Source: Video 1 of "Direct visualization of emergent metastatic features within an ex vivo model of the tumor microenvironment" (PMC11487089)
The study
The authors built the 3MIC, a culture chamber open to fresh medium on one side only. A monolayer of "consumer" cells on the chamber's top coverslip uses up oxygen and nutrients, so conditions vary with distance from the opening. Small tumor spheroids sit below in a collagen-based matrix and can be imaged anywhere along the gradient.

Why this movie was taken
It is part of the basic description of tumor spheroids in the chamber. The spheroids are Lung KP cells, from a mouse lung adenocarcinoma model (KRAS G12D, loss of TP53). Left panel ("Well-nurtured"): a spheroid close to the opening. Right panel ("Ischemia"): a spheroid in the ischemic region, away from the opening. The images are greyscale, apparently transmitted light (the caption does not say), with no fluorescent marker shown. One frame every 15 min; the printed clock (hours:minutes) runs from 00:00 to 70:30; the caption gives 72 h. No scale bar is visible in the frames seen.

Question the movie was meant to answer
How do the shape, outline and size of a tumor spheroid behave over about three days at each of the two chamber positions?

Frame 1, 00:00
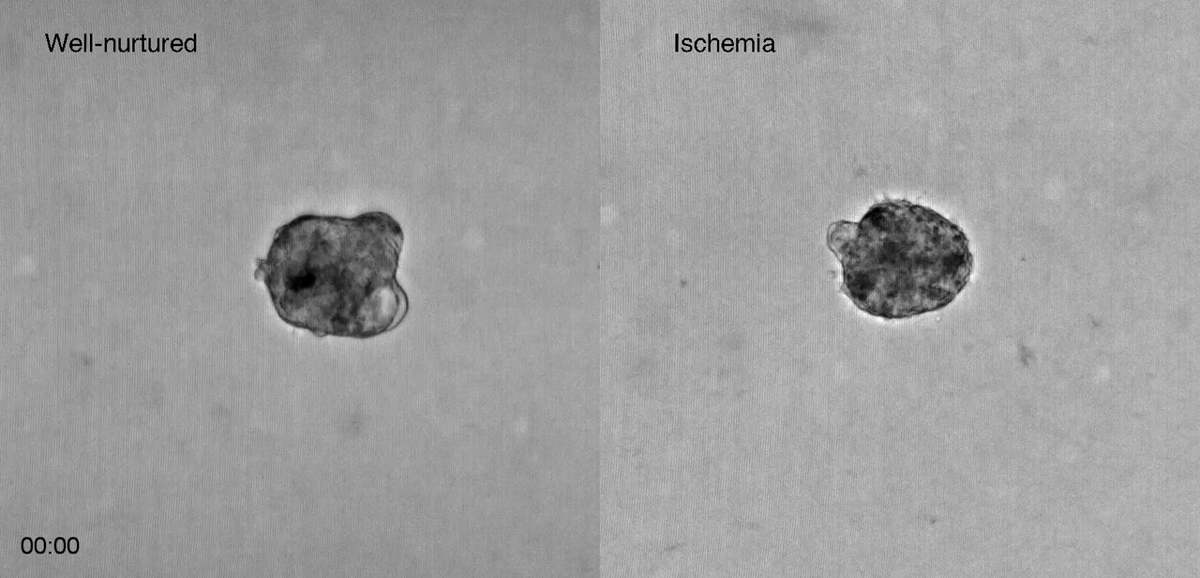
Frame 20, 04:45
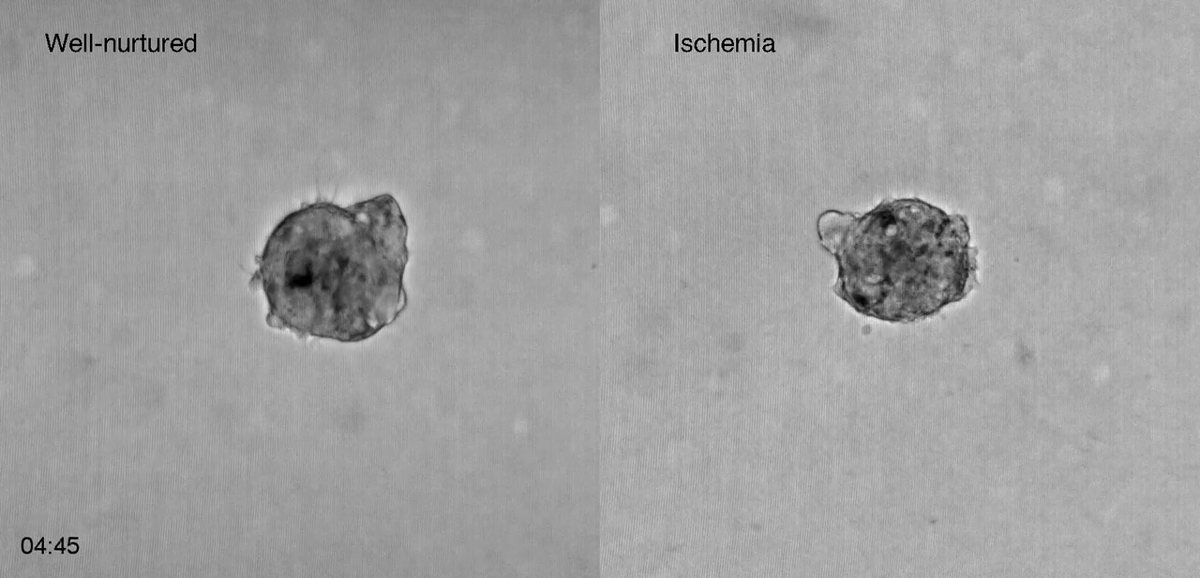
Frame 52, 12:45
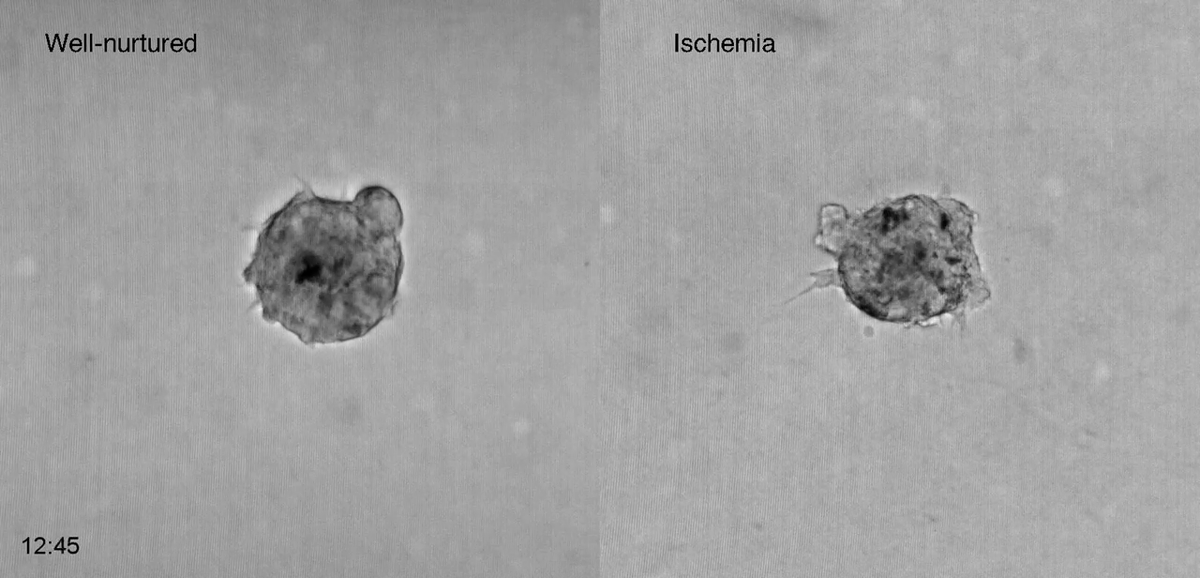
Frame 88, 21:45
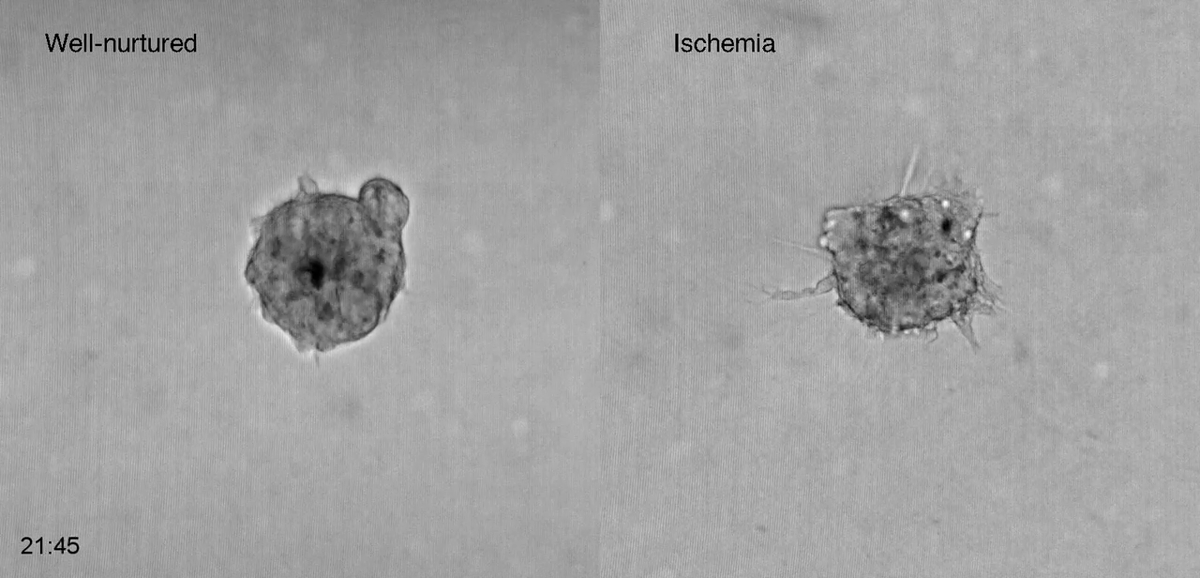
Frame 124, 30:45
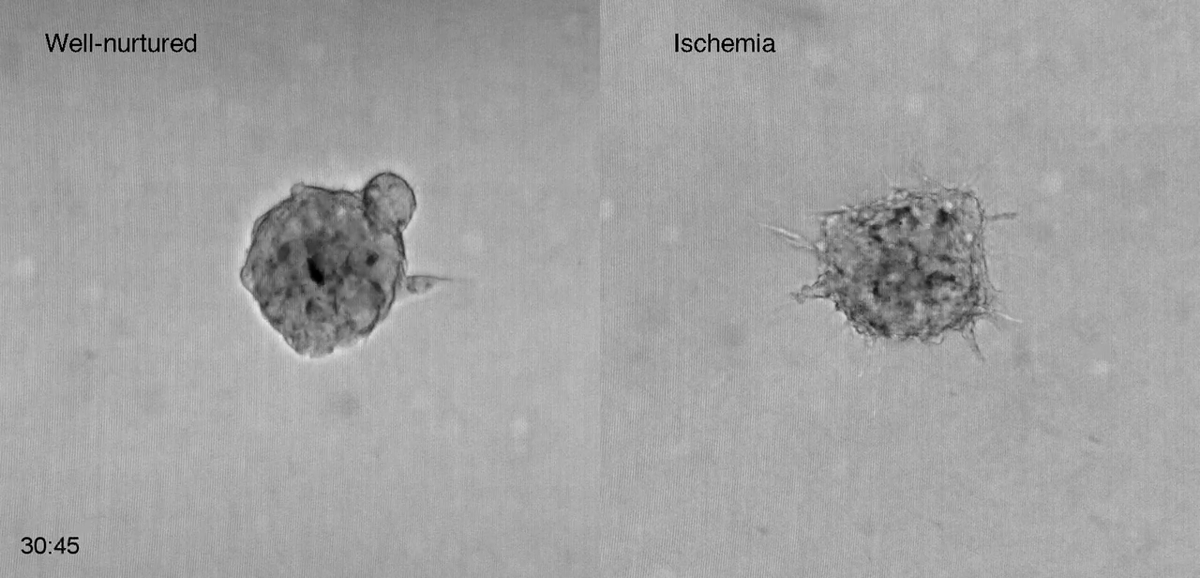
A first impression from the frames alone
Same area gain, opposite trend in optical density: the ischemic tumor becomes paler while the well-nurtured one stays dense. Seen: both outlines roughly double in area. The ischemic body starts dark and compact, then by about 38-50 h becomes mid-grey, granular and full of bright gaps between cell-sized units. The well-nurtured body stays dense, with a dark core. Inference: the ischemic tumor may enlarge mainly by thinning, flattening or opening spaces between cells, with little new biomass, while the well-nurtured one adds or keeps material in depth. Projected area alone would hide this. It fits the companion FUCCI contrast but comes from an independent cue. Transmitted-light darkness is not mass, and the two backgrounds differ.

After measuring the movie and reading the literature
Starved tumor ball pales more while growing
In one filmed pair, both tumor balls turn paler as they enlarge; the one far from fresh medium pales more and loses its bright rim, but the total light each removes rises almost equally, so paling does not show that it adds less material.

A tumor ball seen in transmitted light looks dark mainly because packed cells scatter and bend light away from the objective. The first reader saw both balls double in outline while only the ischemic one paled, and inferred that it was thinning without adding much material.

What cannot be tested comes first. There is one spheroid pair, one focal plane, and no cell count, height or dry mass. No other movie opened carries this channel.

In that pair, both bodies pale. Mean optical density falls from 0.72 to about 0.50 in the well-nurtured spheroid and from 0.76 to about 0.35 in the ischemic one. Both drop by a quarter to a third in nine hours; the ischemic one continues to about 27 h, then holds. So the trend is shared, not opposite, and ischemia deepens it. Only the ischemic spheroid loses its bright rim, as its smooth contour gives way to ruffles and protrusions. Background structure keeps its contrast, and assumed display offsets leave the ranking unchanged, though focus relative to the spheroid's own height remains open.

The biomass inference does not hold. Integrated optical density ends 35% up in the well-nurtured body and 10% up in the ischemic one, but the total linear light deficit, bright rim included, rises 54% and 44%, and 12% and 13% by 27 h. Much of the apparent contrast therefore reflects how light is distributed between interior and rim, and how strongly a logarithm weights the darkest pixels. Darkness is not mass in any case, and bright speckles may be lensing, not gaps.

Nuclear movies give mixed support for loosening. In Video 2 detected nuclei per hull area fall 37% in the well-nurtured and 54% in the ischemic spheroid. In Video 3 ischemic spacing grows over 72 h but is flat through the first 24 h, when the paling happens; packed early nuclei merge, so that timing is weak evidence either way.

The paper supplies the biology by other means: lower local cell density, E-cadherin falling with distance and few dividing cells. Its Fig 2A stills show paling by 24 h even without consumers. None of the figures opened plots darkness.

I read the movie as early loosening at both positions plus stronger edge break-up in ischemia, a transmitted-light view of dispersal the authors already reported. That cause is inferred. Flattening, lower cell refractive index under hypoxia, loss of dark dead material and starting differences between two spheroids remain open. Z-stacks or quantitative phase imaging of many pairs would decide.

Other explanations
A. Redistribution of light: loss of a steep refracting edge lowers darkness inside and brightness outside together, with little change in material (about 40% as a main contributor, compatible with the best explanation). For: rim-included linear deficit is nearly equal. Against: interior pales at every depth.
B. Flattening in depth (about 30%, may co-occur). For: more area at lower OD; more nuclei in focus in V3. Against: no z data.
C. Focus relative to the spheroid's own height, or display processing (about 15%). For: single plane, unknown display mapping, rim is focus-sensitive. Against: background structure and offset tests.
D. Cells optically lighter under hypoxia or acid (about 10%). For: PMC9688862, colon cells. Against: not measured here.
E. Loss of dark dead or condensed material (about 15% as contributor). For: dark blotches early. Against: some persist; no viability stain.
F. Starting-state variation between two spheroids (about 30% for part of the size). n=1 pair, different starting size, OD and rim.

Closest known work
PMC11487089 (source, opened) is nearest: same cells, chamber and biology (dispersion, lower cell density, lower E-cadherin) by label; left as new is only that transmitted darkness and the bright rim change too, in one pair.
PMC11665421 (opened): bright-field spheroid invasion and disintegration in collagen/GelMA; outline radius, no ischemia and no darkness measure in the passages read.
PMC9688862 (opened): hypoxia lowers refractive index of colon cells; single cells.
PMC13768457 (opened): compaction of loose peripheral aggregates before protrusion, the opposite order; no metabolic gradient.
PMC6361217, PMC5400613 (abstracts only): adhesion and spheroid compactness.

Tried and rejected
First script gave no output, rerun on every third frame. 'Opposite trend' rejected. 'Well-nurtured body keeps its darkness' rejected for the first day. Integrated OD as evidence of little ischemic biomass rejected: the difference depends on the metric. V3 nuclei rising 19 to 96 not used as division, and early V3 spacing not trusted, because packed nuclei merge; vertex detection picks up lines. Fig 2A pixels could not be measured, judged by eye. A clear rounded structure in the late ischemic body (frames 240-283) was not pursued.

